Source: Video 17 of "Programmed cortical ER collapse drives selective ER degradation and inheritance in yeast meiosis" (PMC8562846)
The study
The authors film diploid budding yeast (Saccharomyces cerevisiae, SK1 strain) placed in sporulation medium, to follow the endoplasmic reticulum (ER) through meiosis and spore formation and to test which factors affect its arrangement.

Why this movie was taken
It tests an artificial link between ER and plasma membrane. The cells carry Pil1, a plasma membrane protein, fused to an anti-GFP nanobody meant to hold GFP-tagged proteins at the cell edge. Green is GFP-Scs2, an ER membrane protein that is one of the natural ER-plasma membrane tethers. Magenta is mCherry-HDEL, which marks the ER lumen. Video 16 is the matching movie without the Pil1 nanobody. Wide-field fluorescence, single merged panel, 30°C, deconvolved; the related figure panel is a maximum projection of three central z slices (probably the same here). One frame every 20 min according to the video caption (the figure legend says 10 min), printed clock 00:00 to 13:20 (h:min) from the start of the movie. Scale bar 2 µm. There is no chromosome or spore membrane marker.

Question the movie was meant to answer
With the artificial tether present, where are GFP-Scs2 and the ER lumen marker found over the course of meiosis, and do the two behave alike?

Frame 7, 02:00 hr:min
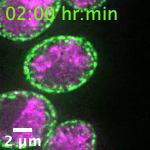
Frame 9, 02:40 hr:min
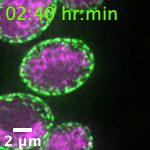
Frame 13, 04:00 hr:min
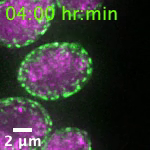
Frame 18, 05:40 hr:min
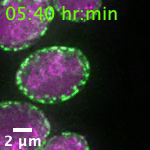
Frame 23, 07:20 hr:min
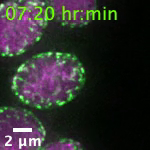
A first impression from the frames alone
Luminal mCherry, without GFP-Scs2, appears to fill a vacuole-like space after cortical ER withdraws. Seen: early on (00:00-01:20) both cells have an HDEL-poor region. From about 02:40 in the best-followed cell, and by about 05:20 in the neighbour, it looks smoothly filled with mCherry and stays GFP-poor. In the best-followed cell the fill is clearest at 04:20-07:00, opposite the HDEL rings. After 09:40 that side of the cell holds the grey-green mixed haze. Known: mCherry resists vacuolar proteases, and autophagy of ER delivers luminal reporters to the vacuole. Inference: ER that detached from the cortex may be consumed by autophagy during or after the divisions, while Pil1-held Scs2 membrane is spared. The tether would then separate ER that is eaten from ER that is not, hours before lysis. Out-of-focus HDEL, display scaling or vacuolar autofluorescence could give the same look.

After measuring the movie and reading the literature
Red ER marker modestly enriches in likely vacuole
In two of five yeast cells measured during meiosis, both with an artificial tether, a vacuole-like space became redder with the ER-lumen marker as the ER pulled inward, but the space was already red beforehand, the other three cells showed no net rise, and the ER degradation that would explain it is already described in the paper.

During yeast meiosis the cortical ER collapses inward and part of it is eaten by autophagy. The first reader thought this movie shows luminal mCherry filling the vacuole from about 02:40 while GFP-Scs2, pinned to the plasma membrane, is spared.

The tests that would decide this are missing: no vacuole marker, no autophagy-blocked cell with this reporter, no cell without mCherry-HDEL. What can be measured is brightness. Net red rose in 2 of 5 cells, and in 1 of the 2 claimed in this movie.

In the best-followed cell the smooth space opposite the nuclei is already red at the start (59-81 units in clean disks). It is 97 by 02:20 and then stays near 97-101 for hours; fixed-region means rise 26%. The change is a step at ER collapse, not a gradual filling at 04:20-07:00. The later impression arises because the rest of the cell dims: whole-cell red falls from 103 to 91. Green stays flat near 50 until lysis.

The neighbour does not fill: 80, 74, 84, 77, then 71. A rise in my first measurement was the scale bar.

Other movies are mixed. The tethered-Rtn1 cell (V19) rises about 44%. The untethered Rtn1 cell (V18) shows no net rise, and the untethered Scs2 cell (V16) is red before collapse and then falls. Green does not demonstrate sparing either: it is alike in tethered V19 and untethered V16, and falls in V18.

My reading, at about even odds, is that the space is vacuole, red from the beginning, with a modest extra delivery around collapse. Projected or out-of-focus ER is a serious rival, because these are wide-field maximum projections and the step coincides with ER moving inward. The plateau and V19 argue against it as the whole cause. Vacuole identity, autophagy and Scs2 sparing remain inference.

The paper already establishes the biology in other strains. Rtn1-GFP reaches Vph1-marked vacuoles in an Atg1-dependent way (Fig. 5B). Tethering Rtn1 spares it, while luminal Pdi1-GFP in the same tethered cells is still clipped, though less (Fig. 7C-G). Fig. 4C shows this experiment without discussing the vacuole. An HDEL reporter entering the vacuole was also known in vegetative yeast (PMC4163648). Only this reporter in the tethered-Scs2 strain is unreported, and one cell with a flat neighbour is a weak illustration of a known result.

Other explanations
1. Out-of-focus or projected ER moved over the space (about 0.3 as main cause of the step). For: wide-field, 3-slice maximum projection; the step coincides with collapse, when the red surround rises from about 80-84 to 108-116. Against: level holds at 97-101 while whole-cell red later falls; V19 climbs for hours after collapse.
2. Pre-existing vacuolar red (autofluorescence or earlier delivery) with no true meiotic gain (about 0.2). For: red before collapse in all four HDEL movies measured; 3 of 5 cells without net rise; main-cell early scatter 59-81. Against: the sustained main-cell plateau and V19. Probably true of the baseline.
3. Vacuole shrinkage or rearrangement concentrating or moving a fixed pool: possible, not measurable without a membrane marker.
4. Display scaling or bleaching: unlikely; they would not raise one cell and leave its neighbour flat.
5. Low green from acid quenching or simply from low cytosolic haze, not sparing: cannot be excluded.

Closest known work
PMC8562846 (source; opened) is nearest: same meiotic ER-phagy with Vph1, Atg1 depletion and blots; differs in reporter (Rtn1-GFP, Pdi1-GFP rather than mCherry-HDEL) and in tethering Rtn1 rather than Scs2. What is left as new is only this reporter and this tethered protein, live, and not demonstrated.
PMC4163648 (passages opened): ssGFP-HDEL dots inside vacuoles of protease-deficient opi1 atg7 yeast; luminal HDEL reporter reaching the vacuole, but vegetative and independent of core autophagy.
PMC7335187, PMC8833162, PMC7744050, PMC3386919 (abstract openings only): ER-phagy or nucleophagy in starved or growing yeast, no meiosis or tether.

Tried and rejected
Threshold and watershed masks failed; ring fit replaced them. First neighbour ROI rise was the scale bar. Smoothest-disk search sometimes landed on bright ER (main f10, f23; V19 f4, f7, f14, f22) and those were dropped by eye; main f4 was replaced by a hand-placed disk, and several neighbour and other disks were hand-adjusted in a check, so they are not fully blind. V16 after frame 8 was dropped because disks sat between nuclei. Lysis as a test of a red pool was undecided: red 103 to 98, green 49 to 81. My first claim that untethered cells have more vacuolar green was withdrawn: V19 and V16 do not differ. One lysis literature search found nothing closer.

